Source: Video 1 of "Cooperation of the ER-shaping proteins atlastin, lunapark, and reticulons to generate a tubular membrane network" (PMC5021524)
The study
The authors use live imaging of stable human U2OS cell lines, together with Xenopus egg extracts, to study how three kinds of ER membrane protein, the atlastins (ATL, membrane-anchored GTPases that fuse ER membranes), the reticulons and lunapark, affect the shape of the ER.

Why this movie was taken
It belongs to the experiments in which mutant atlastins are expressed in living cells. The U2OS cell stably expresses ATL-1 K80A, a mutant defective in GTP hydrolysis, tagged with GFP. The single greyscale panel shows GFP fluorescence, which reports where the tagged mutant protein, an ER membrane protein, is. Spinning-disk confocal imaging of a live cell, one image every 0.05 s for 5 s (100 frames), played at the speed it was acquired (20 frames per s). The whole image is 87 × 66 µm; there is no printed clock or scale bar. No structure is labelled in the frames.

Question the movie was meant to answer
What do the ER membranes look like in a cell expressing this GTPase-defective atlastin, and how do they behave over a few seconds?

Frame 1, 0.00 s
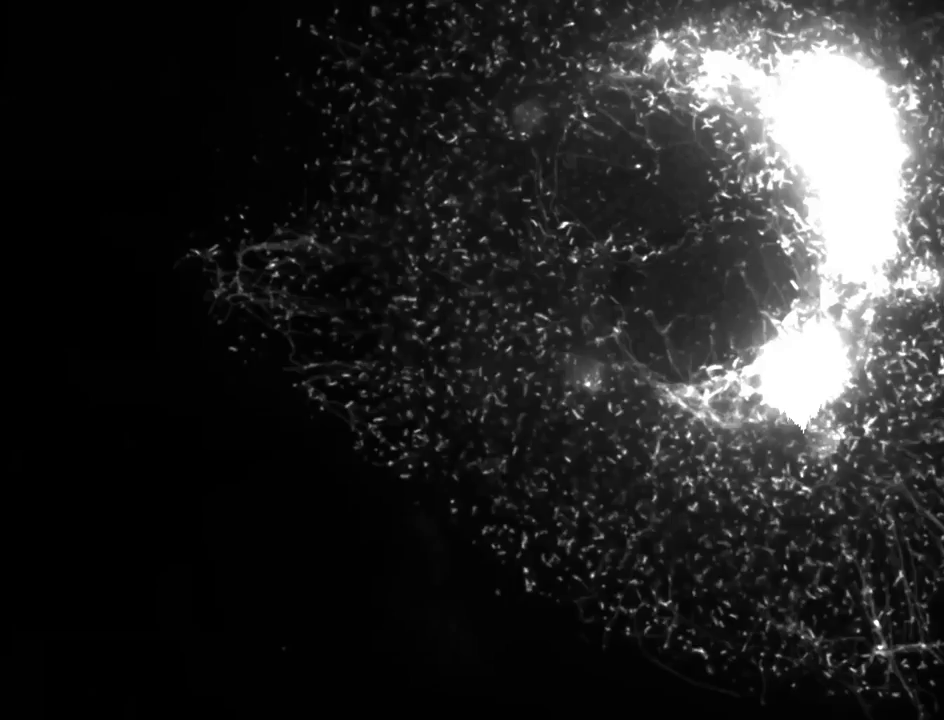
The ER is normally one continuous membrane system: the nuclear envelope, sheets, and a peripheral network of tubules joined at three-way junctions. Reticulons help keep tubules highly curved. Atlastins sit in the membranes of opposing tubules, pair up, and use GTP hydrolysis to fuse them, making new junctions as others are lost. K80A atlastin cannot hydrolyse GTP properly and is known from other work to interfere with the endogenous protein, so this cell tests what happens to the network when fusion is compromised.

The ER here already looks fragmented. Instead of a polygonal mesh, the mutant protein marks well over a thousand separate dots and short rods in this plane alone, typically about half a micrometre to one micrometre long and rarely up to two, scattered to the cell edge. Some long, sparsely branched tubules survive at the pointed cell tip, near the lower margin, and around the dark area that is probably the nucleus. Beside it, the protein is concentrated in huge masses, perhaps collapsed or stacked membrane, though saturation hides their structure.

One frame cannot prove the pieces are disconnected: the mutant could be clustered along dimmer continuous tubules, or tubules could leave the focal plane. Their motion should help, since free fragments should jiggle independently, whereas linked ones should move together.

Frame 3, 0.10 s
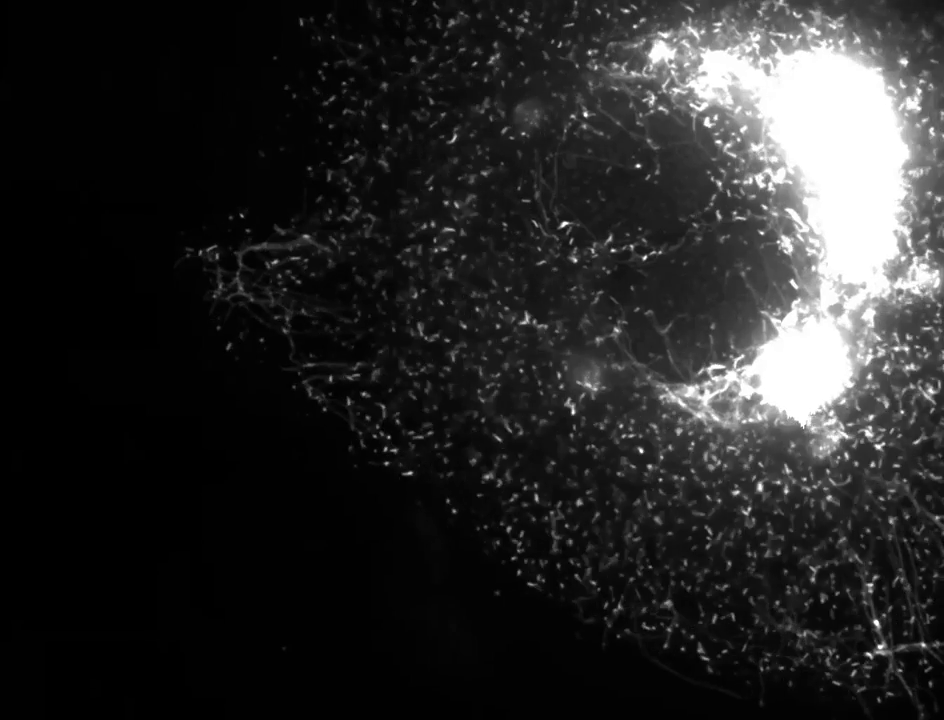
Within a tenth of a second the small ER pieces have moved so much that most cannot be matched from one image to the next, in either position or orientation, and neighbours share no common direction. This favours separate fragments tumbling freely in the cytosol over protein clusters on continuous, dim tubules, which should hold their pattern this briefly. Thermal motion is the likely driver: a motor moving at about 1 µm/s would carry a piece only about 0.1 µm in this time, whereas diffusion could shift and rotate a micrometre-long rod several times more. Some pieces probably also leave the focal plane.

The long tubules at the cell tip, near the nucleus and in the lower margin keep their courses, as do the huge masses, so the whole cell is not shifting. Those tubules are probably held by the cytoskeleton or their remaining connections. A few short pieces beside the nucleus also stay put, suggesting that some fragments are tethered or still linked.

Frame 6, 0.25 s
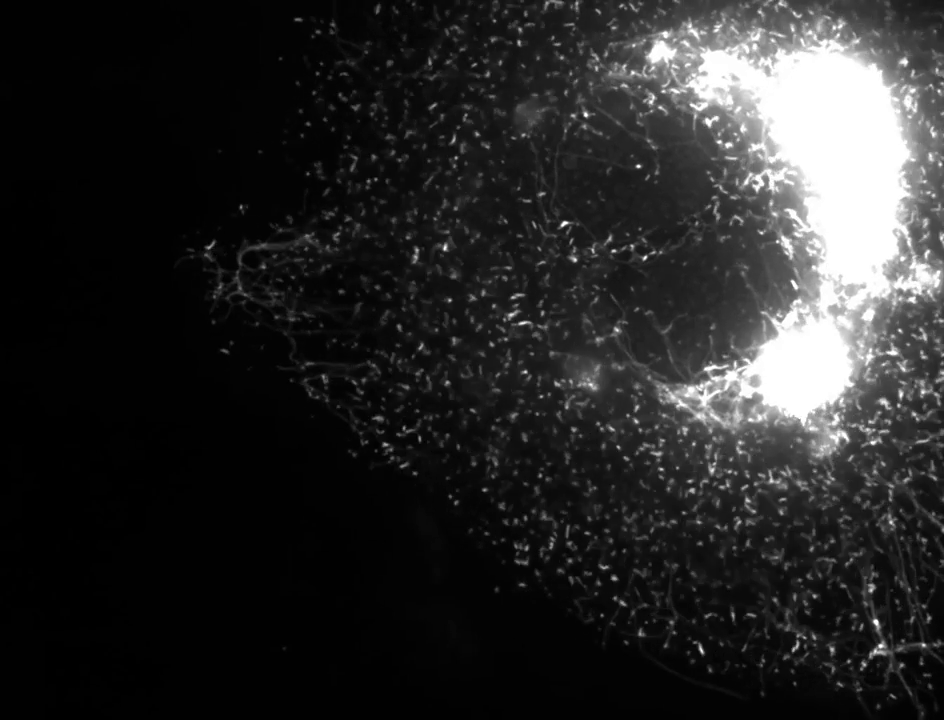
The short ER pieces keep reshuffling independently, while the population neither drifts nor visibly knits together. Even between images only 0.05 s apart, most rods cannot be matched, though a few near the lower margin seem to stay close to their place. The pieces remain spread across the cytoplasm, as expected for random motion without net flow. Thermal motion remains the best explanation, but without reliable tracks, active stirring of the cytoplasm cannot be excluded.

The surviving tubules at the cell tip, around the nucleus and in the lower margin keep their courses while rods rearrange right beside them. That contrast probably reflects attachment: the long tubules are anchored or connected, and most rods are not.

Such crowded fragments probably meet often, yet no mesh appears, consistent with impaired atlastin-mediated fusion. Individual encounters cannot be resolved, however, and 0.15 s is too short to rule out occasional fusion.

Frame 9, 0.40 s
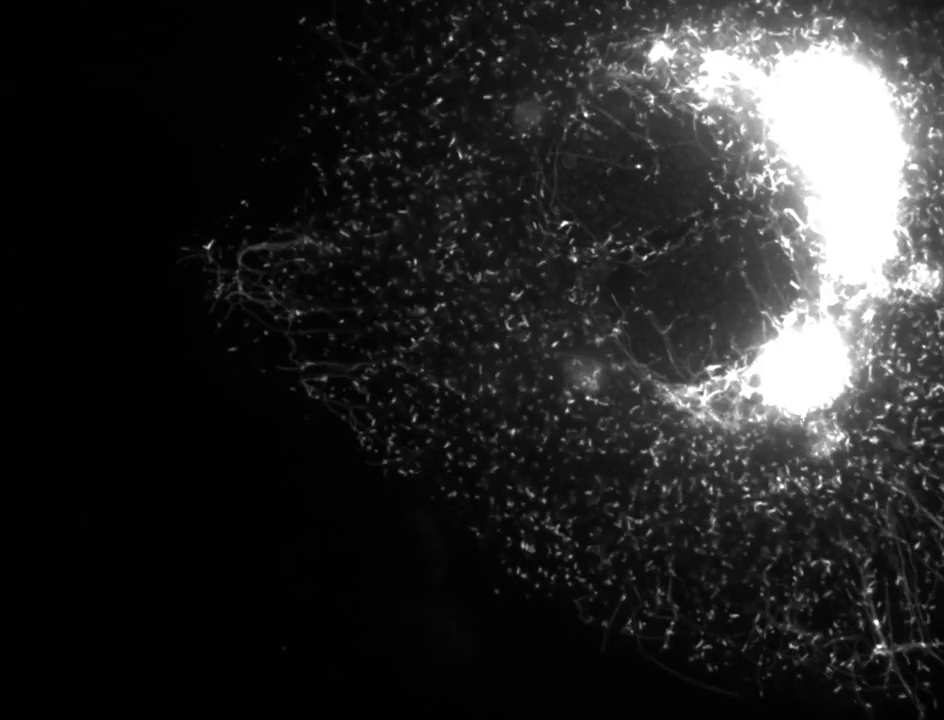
The cell appears to be in a steady state: its ER fragments keep scrambling while the overall organisation holds. Most rods again change position and angle between successive images, but they stay similar in length and density, with no visible trend toward longer tubules or finer pieces. Most of the breakup therefore happened before recording began, so these images show its result. In other work, the network fragments when atlastin is inhibited or reticulons are overexpressed (PMC5021519), which may be how these pieces formed.

The persistent membrane is more than isolated long tubules. Next to the smaller mass, a compact branched patch keeps its branches and the round unlabelled gaps between them, probably spaces occupied by other organelles. Some junctions thus survive despite the mutant, perhaps because residual endogenous atlastin maintains them or because they turn over slowly. Nearby rods do not visibly add new lasting branches, though 0.15 s would miss rare fusion.

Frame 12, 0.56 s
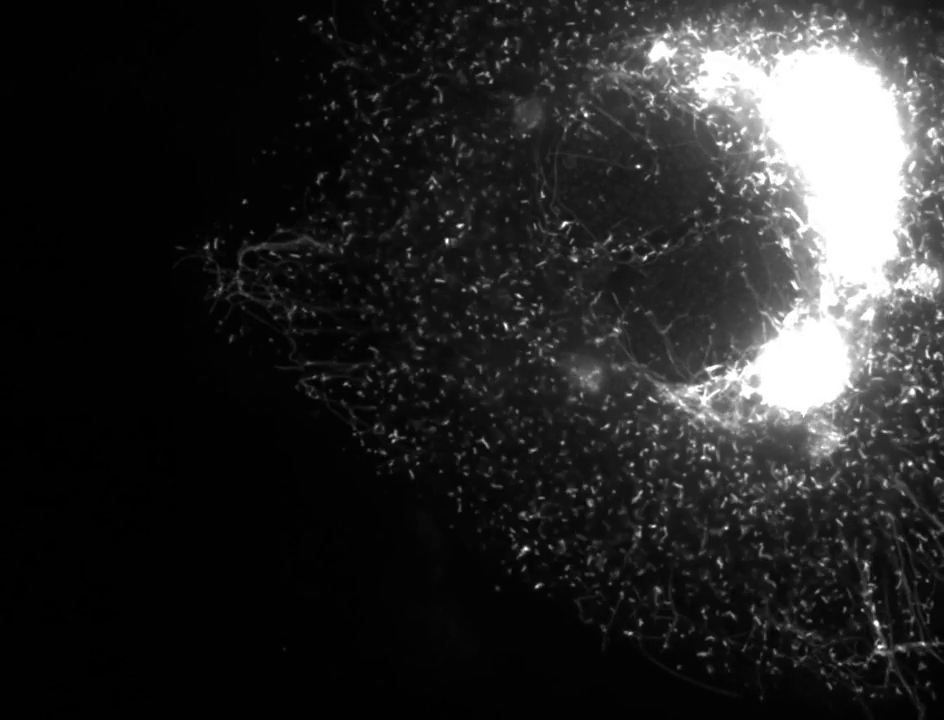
The ER stays in the same divided state: free pieces are still reshuffled at random from one image to the next, while attached membrane holds its layout. No lasting joining or splitting can be seen.

A band of ER crossing the dark nuclear region offers a useful comparison. Its bright segments, linked by dimmer membrane, keep nearly the same pattern throughout, as do the bright spots on the branched tubules at the lower margin. This is how mutant protein unevenly distributed along connected tubules should behave, and the peripheral rods do not behave this way, which strengthens the case that they are detached. The band probably lies in a fold of a lobed nucleus, or between two nuclei.

Many free pieces still look like short rods, some bent or hooked, rather than round vesicles. They probably remain small tubules, whose curvature proteins such as reticulons could stabilise, although reticulons are not labelled here.

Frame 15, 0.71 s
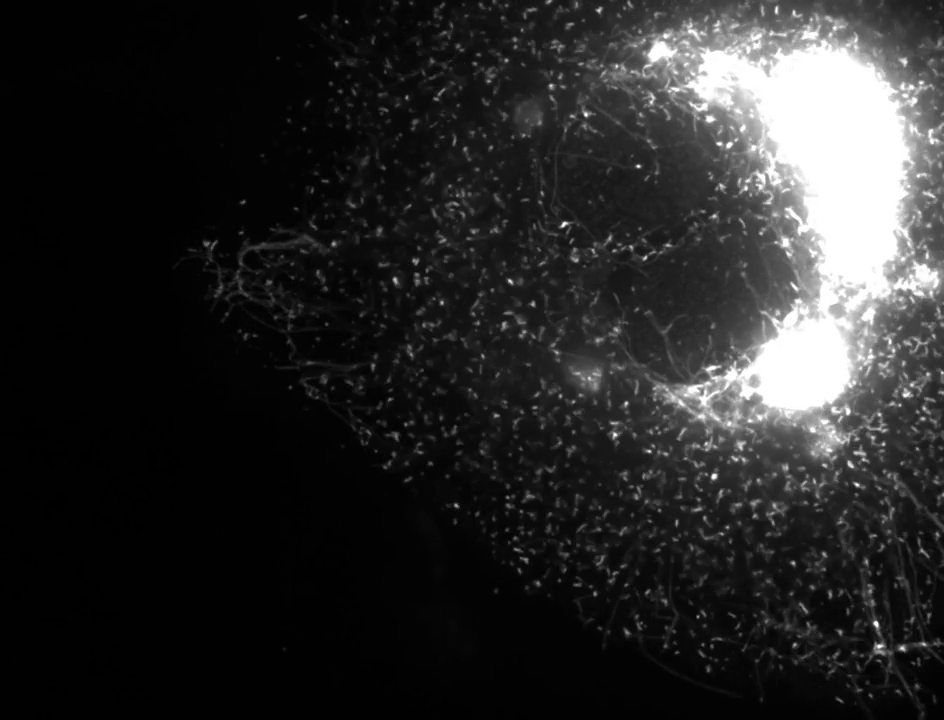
The ER remains split into mobile pieces and anchored membrane, with no lasting change in either over this 0.15 s. Free rods again swap positions and angles at every image, right up to the cell edge, while the branches beside the smaller mass and the long tubules in the lower margin hold their layout. Beside that mass, several pieces now line up into what looks like a short chain, but crowded rods will align by chance, so one image is not evidence of fusion.

Many surviving long tubules are dimmer than the rods around them, although motion should blur the rods and make them fainter, not brighter. The mutant may therefore be sparser in the tubules that persist, perhaps leaving endogenous atlastin enough activity to maintain them. A slightly different focal height or thinner tubules could also explain this, and a second ER marker would be needed to compare mutant density with the amount of membrane.

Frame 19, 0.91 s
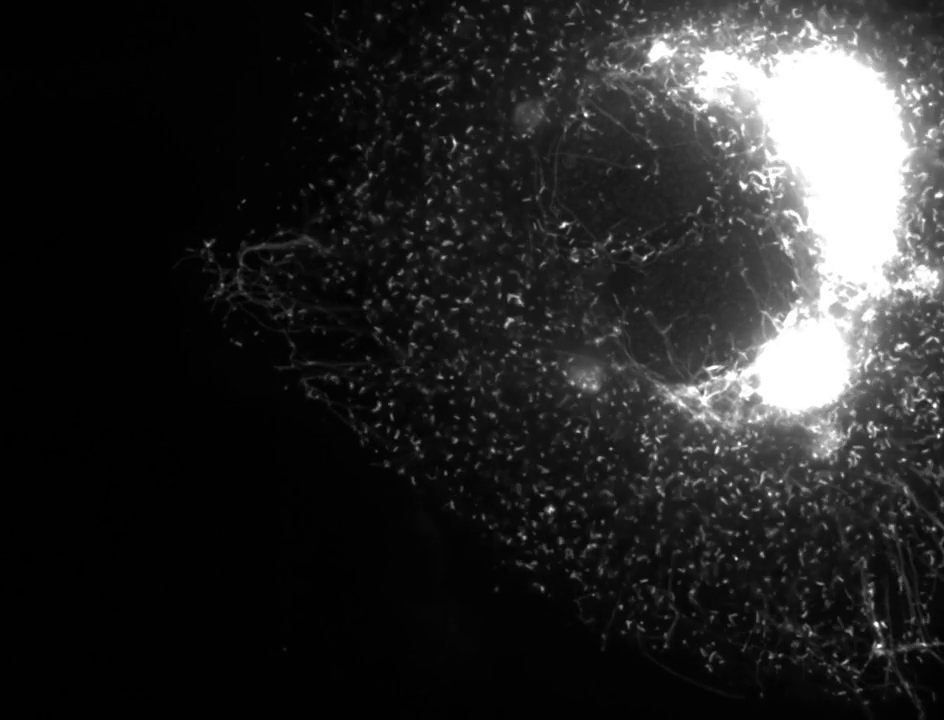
The ER fragments keep meeting and parting without visibly joining. The short chain beside the smaller mass at 0.71 s is no longer there by the next image. At the edge of the hazy patch beneath that mass, a curved strand is long at 0.86 s but only a shorter bent piece remains at 0.91 s. It could be one piece held at the patch and flexing, or successive rods crossing. Away from the patch, chance crowding explains such alignments better than new tubules, although pieces leaving focus could also break up a chain.

The lack of lasting pairs in the open cytoplasm hints at a defect earlier than membrane merging. In other work, atlastins use GTP to tether membranes before fusing them, and membranes tethered by the yeast relative Sey1p stay stably attached even when they fail to fuse (PMC5562884), so fragments that could dock but not fuse should stay stuck together. Their rapid parting suggests stable tethering is also rare here, though overlap in the image does not prove contact.

The branches beside that mass and the long tubules in the lower margin keep their layout, so attached membrane still shows no turnover over 0.2 s.

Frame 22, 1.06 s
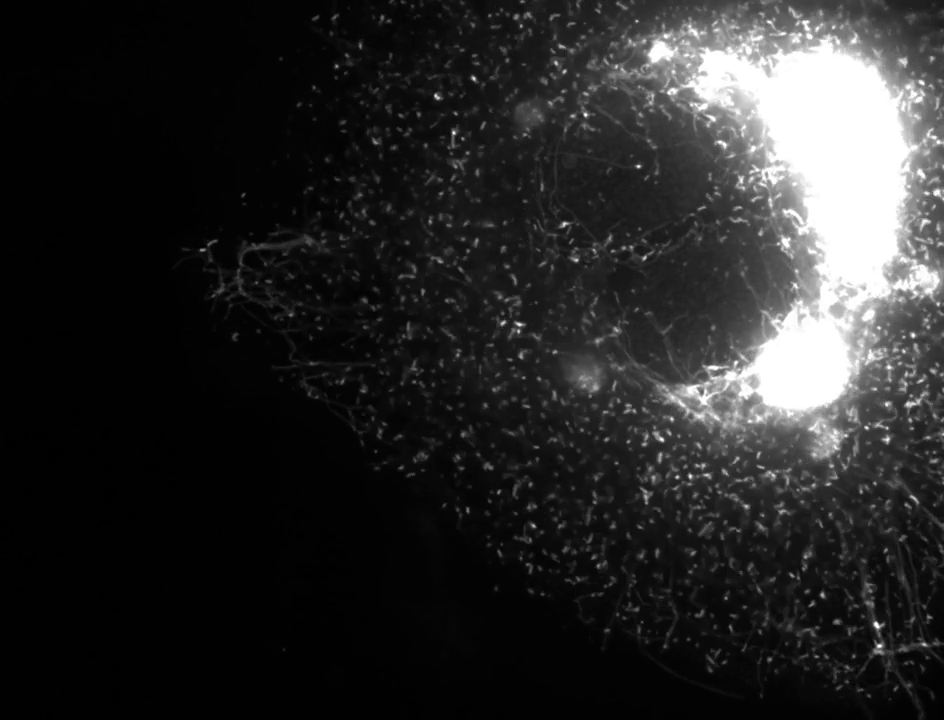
The ER remains divided into mobile fragments and anchored membrane, and about a second of recording now begins to limit how often fragments can be fusing. Rods a micrometre or two apart, moving this fast, have probably had many close encounters, yet they are no longer or sparser than at the start. Below the smaller mass, a zigzag of rods at 1.01 s is no longer recognisable at 1.06 s, another alignment that did not last. Most encounters therefore seem unproductive, though occasional fusion balanced by breakage would look the same.

The mutation offers a possible reason for the missing tethering too: lysine 80 lies in the loop that holds GTP's phosphates, so the mutant may bind GTP poorly as well as fail to hydrolyse it. Atlastins need GTP to pair across membranes.

The branches beside that mass and the bright junction on the lower-margin tubules persist while rods rearrange around them, so existing connections still do not visibly turn over.

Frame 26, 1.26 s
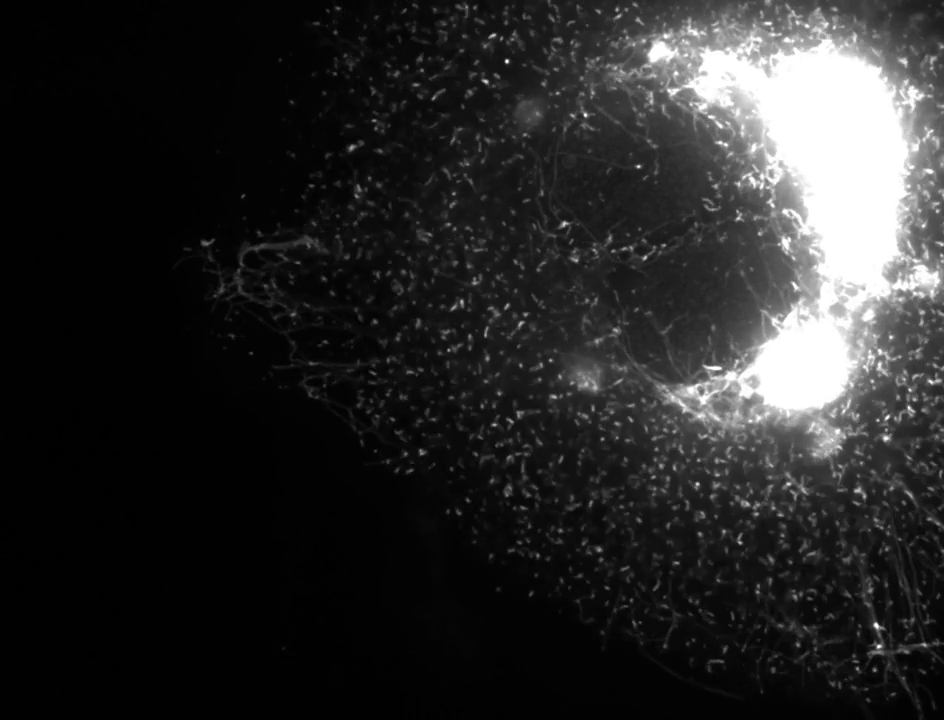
The divided ER stays in its steady state, but one bright piece shows that looking like a rod does not make membrane free. Just above the branched patch beside the smaller mass, a bright stretch about 1.5 µm long keeps its place throughout these 0.2 s, changing its tilt by only a few degrees, while rods in the open cytoplasm below cannot be matched from one image to the next. Dimmer strands lead from its ends, one of them down to the branched patch, so it is most simply a bright stretch of a connected tubule, rich in mutant protein or flatter in the focal plane, rather than a detached fragment. A fragment docked on those strands without fusing would look much the same.

Out in the cytoplasm, an unusually long rod of about 2 to 3 µm at 1.21 s is not recognisable at 1.26 s. It could have tilted out of focus, broken, or been two rods aligned by chance, so it is not evidence of lasting growth. The lower-margin tubules and their bright junction keep their layout.

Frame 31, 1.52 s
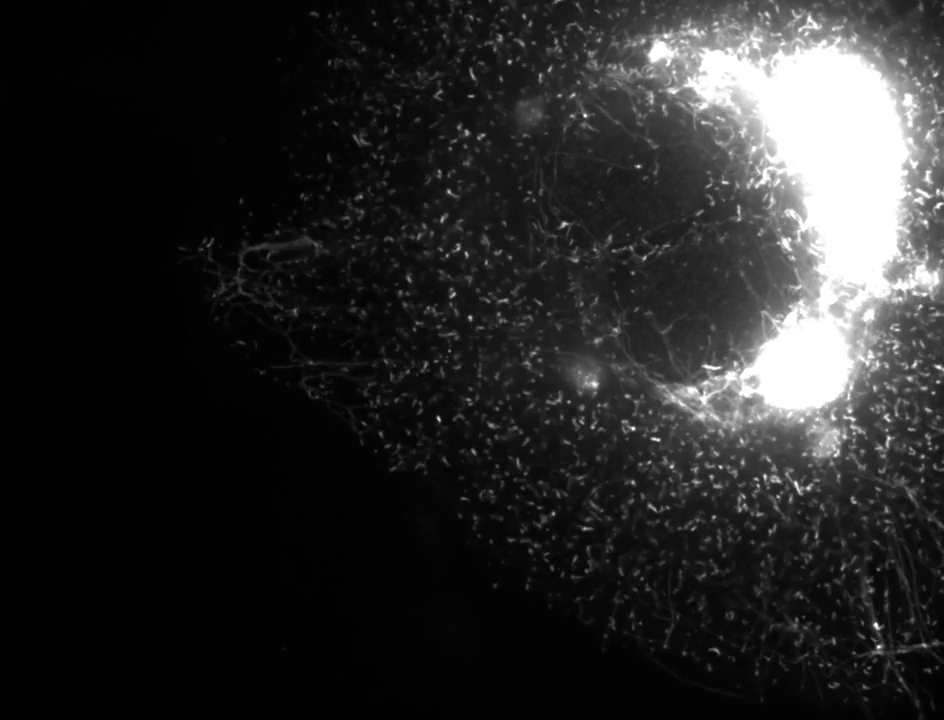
The divided ER holds its steady state, and the contrast between mobile and anchored membrane now extends to a third form. Three round, grainy patches, roughly 3 to 4 µm across, one beneath the smaller mass and two in the cytoplasm flanking the nucleus, keep their places while rods scramble around them. The bright specks inside them vary between images, so the patches may be loose clusters of ER pieces, fragments enclosed in another organelle, or membrane partly out of focus. Without a second marker these cannot be told apart.

Near the lower margin, a lone thin tubule persists among the rods, though its visible length and curve vary. It is probably anchored along part of its length while the rest flexes or leaves the focal plane.

The bright stretch above the branched patch stays put apart from a slight tilt, still joined by dim strands to the patch. It moves as attached membrane should, pivoting slowly where free rods lose their orientation between images.

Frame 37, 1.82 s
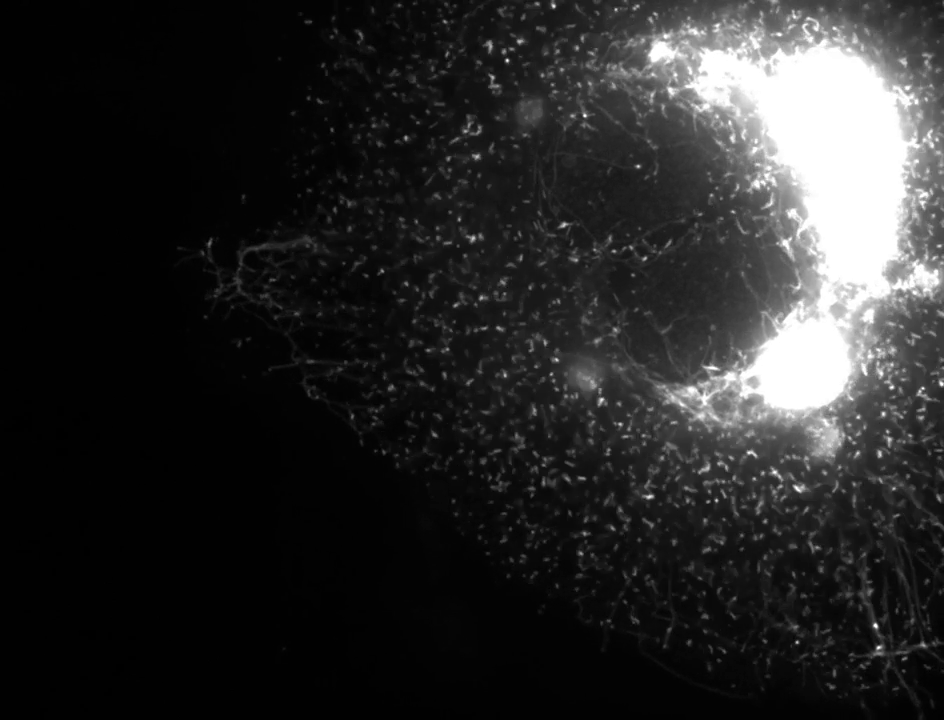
The ER stays divided, and its attached membrane moves in two ways: slow flexing along tubules and fast swinging at a loose end. The bright stretch above the branched patch looks a little shorter from 1.67 to 1.82 s but stays bright and in place, still joined to the branches beneath. It probably tilts slightly out of the focal plane.

At the cell tip, a rod about a micrometre long sits at the free end of a thin tubule and changes angle at nearly every image, yet its base stays at the same spot. It is probably a tubule end, or a fragment docked there, swinging on a flexible joint, and it shows how a rod behaves when only one end is held. Nearby, the broad band and neighbouring branches change slightly in outline but keep their general course, so this network is probably held at several points and shaken by thermal motion between them.

Rods in the open cytoplasm still reshuffle at every image, with no lasting chains and no loss of the lower-margin tubules.

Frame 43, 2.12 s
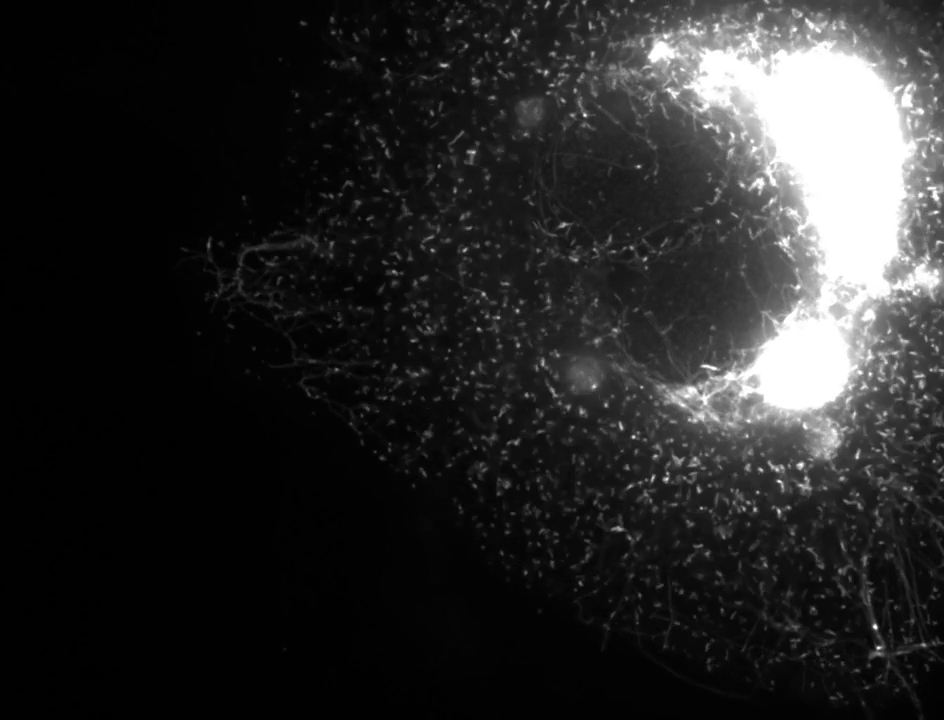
The ER remains divided, and attached membrane keeps its place while it tilts. The bright stretch above the branched patch stays in view at every image and swings by about 10 degrees from 1.82 to 2.12 s, while free rods lose their position and angle in a single image. Its strands to the patch remain visible, which fits a tubule flexing between attachments.

At the cell tip, the rod at the end of the thin tubule now lines up with that tubule for several images, from 1.97 to 2.12 s, so tubule and rod look like one straight piece. It was swinging on the same base just before, so this is a change of angle rather than growth.

In the lower cytoplasm, a bright ring-like cluster at 1.97 s stays at about the same spot and has spread into a dim smear by 2.12 s. It could be a brief association or successive rods crossing by chance, but it leaves no lasting tubule. The branched patch and lower-margin tubules again show no clear rearrangement.

